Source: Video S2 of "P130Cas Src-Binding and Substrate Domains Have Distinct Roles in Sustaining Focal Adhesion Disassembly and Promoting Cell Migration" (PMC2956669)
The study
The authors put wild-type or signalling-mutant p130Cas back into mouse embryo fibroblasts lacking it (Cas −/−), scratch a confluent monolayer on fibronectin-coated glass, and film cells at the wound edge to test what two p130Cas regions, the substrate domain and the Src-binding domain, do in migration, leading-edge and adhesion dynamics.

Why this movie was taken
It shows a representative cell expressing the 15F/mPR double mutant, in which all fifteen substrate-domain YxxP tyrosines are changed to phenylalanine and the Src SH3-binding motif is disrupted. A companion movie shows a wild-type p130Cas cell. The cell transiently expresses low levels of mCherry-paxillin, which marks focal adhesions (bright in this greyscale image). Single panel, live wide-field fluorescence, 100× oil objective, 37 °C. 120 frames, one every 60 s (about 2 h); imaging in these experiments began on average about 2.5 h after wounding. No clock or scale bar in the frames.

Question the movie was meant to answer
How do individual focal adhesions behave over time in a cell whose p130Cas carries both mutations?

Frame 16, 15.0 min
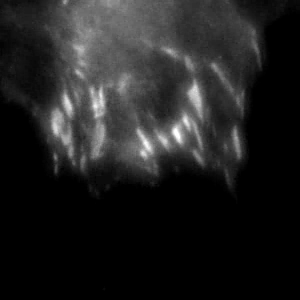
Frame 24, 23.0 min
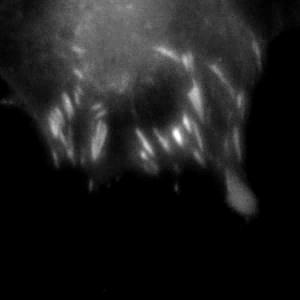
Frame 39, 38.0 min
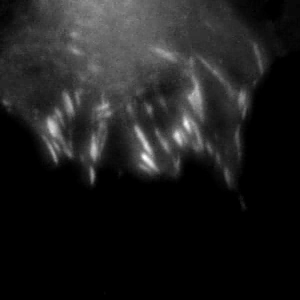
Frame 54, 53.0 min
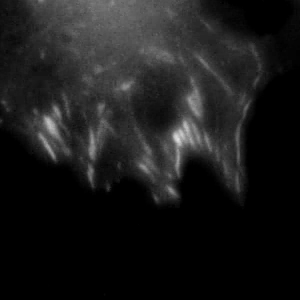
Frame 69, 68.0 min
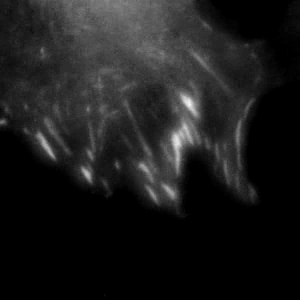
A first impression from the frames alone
Stepwise paxillin losses from large adhesions cluster around the sideways sweeps. Seen or recorded: the gap-bordering adhesion loses about half its paxillin at 12–15 min as the first sweep starts; streaks behind the tip dim at 45–52 min during the second; notch contacts fall at 77–79 min, just before the third; and they weaken again after 100 min, around the fourth. Exceptions exist: the gap adhesion's second loss falls near 33–38 min, and the triangular adhesion fades over 90–109 min. Inference: when p130Cas-dependent release signals are missing, mature contacts may be lost mainly when an edge event changes local tension, which would make turnover episodic. The notes describe the losses one by one without testing this common timing.

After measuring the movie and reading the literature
Contacts weaken in bouts, not beside edge sweeps
In one cell with signalling-dead p130Cas, contacts with the ground lose paxillin faster during the few bouts when the cell edge pushes out, but losses are no more common next to the moving edge than chance, and a few contacts show a brief paxillin patch further inward as they dim.

What fails first: in this cell, losses are not concentrated beside the moving edge. Only 16 of 40 drops fall within 2 min of strong local protrusion, with 15.3 expected, and 8 of 29 at a shorter distance, with 10.7 expected. Weak positive correlations appear only in wide neighbourhoods. Tension, actin and force were not imaged, there is one mutant cell and 4-5 bouts, and the only control movie is one wild-type cell that moves partly out of the field.

What stands: the steps the reader saw are mostly real. Five of nine fitted changes are steps of 31-55% in the sweep periods, one is a step outside them and three are slow. The gap adhesion's drop at 13 min is not saturation, haze or focus. Cell-wide, adhesions weaken faster when the whole edge is active (r 0.5-0.66), with loss slightly ahead of protrusion if anything. So turnover is episodic at the level of the cell, but the edge need not be the cause; a shared contractile pulse would do.

Recovery is mixed. Most drops (27 of 45) regain little, though sliding inflates that count. After the first sweep, two streaks regained 83% and the gap adhesion 38%. This dip and regrowth is the behaviour the paper counts as abortive disassembly, and a stepped decline is plotted for this mutant in Fig 6.

The frames also show something not listed: brief paxillin patches inboard of dimming contacts, stretching inward. Without picking, an adhesion's loss matches its own inboard signal better than its neighbours' (mean r 0.15 against 0.02; r>0.5 in 49 of 211 windows, outboard 21 of 211). The effect is small. The striking fibres were chosen by eye: 8 of 13 flashes met a loss where about 5.4 were expected, and the best correlation rests on a single event. Wild type shows it too (24 of 106), so it says nothing about p130Cas.

Paxillin is known to gather at strained stress fibres, and such events reportedly lower force at the linked adhesion (PMC3749209). That makes fibre strain the best inference for the clear patches; inward sliding or an adhesive actin wave (PMC3206032) remain open. Left as possibly new is only the simultaneous paxillin loss in some linked adhesions. I found no report of this in the open-access searches made, nor any edge timing in the source passages and figures opened.

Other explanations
(a) Adhesions sliding or splitting inward, ~20%. For: inboard-only signal, sum 42.9->41.9 over the first minutes, sliding noted in the paper, patch link also in wild type. Against: at the gap and streaks the patch is separated by a dim gap and fades within minutes.
(b) Ventral adhesive F-actin wave, ~15%. For: travelling haze with sweeps; such waves carry paxillin and occur rarely in MEFs (PMC3206032). Against: narrow patches in line with contacts; global haze lags loss by 4-6 min.
(c) Independent losses that happen to coincide with 4-5 bouts, ~15%. For: local link at chance. Against: cell-wide r 0.5-0.66.
(d) Artefact (haze, focus, bleaching, saturation), ~5% for the main steps: losses outlast the haze and the neighbour cluster holds.
(e) One contractile or Rho pulse driving edge and adhesions: a form of the main reading, not separable here; it fits cell-wide without local coupling.

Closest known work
Nearest, opened (passages): PMC3749209. Paxillin gathers transiently at spontaneous stress-fibre strain sites in fibroblasts on fibronectin; its introduction cites earlier work in which a strain event drops force at the linked adhesion. Same: marker, cell type, brief patches on fibres. Left as possibly new: paxillin falling in the linked adhesion at that moment, seen clearly in a few contacts only.
PMC3711034 (opened, passages): paxillin gathers on AFM-damaged fibres; damage imposed, no edge link.
PMC3206032 (opened, passages): adhesive F-actin waves with paxillin, rare in MEFs; not losses from mature contacts.
PMC3767655 (opened, passages): Rho-kinase inhibition releases paxillin with tau about 16 min, slower than the steps here.
PMC2956669 (source): multi-peak profiles without edge timing.
PMC3136503: not opened, abstract only; automated paxillin tracking.

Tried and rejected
Local sweep as trigger: 16 of 40 against 15.3 expected, 8 of 29 against 10.7. Retraction as local driver in this cell: r near zero or negative. Haze as cause: global haze lags loss. My earlier claim that sweep losses are not regained: withdrawn, the two streaks regained 83% and gap 38%. My earlier weight on r 0.73-0.82 for three chosen fibres: reduced, since gap depends on one event and streak 2 on two. Mutant-specific patches: rejected, present in wild type. First drop list included brief patches themselves (18 min, x98 y100); this entry remained in the 50-drop test of a check. Drift values were printed only to about frame 90.

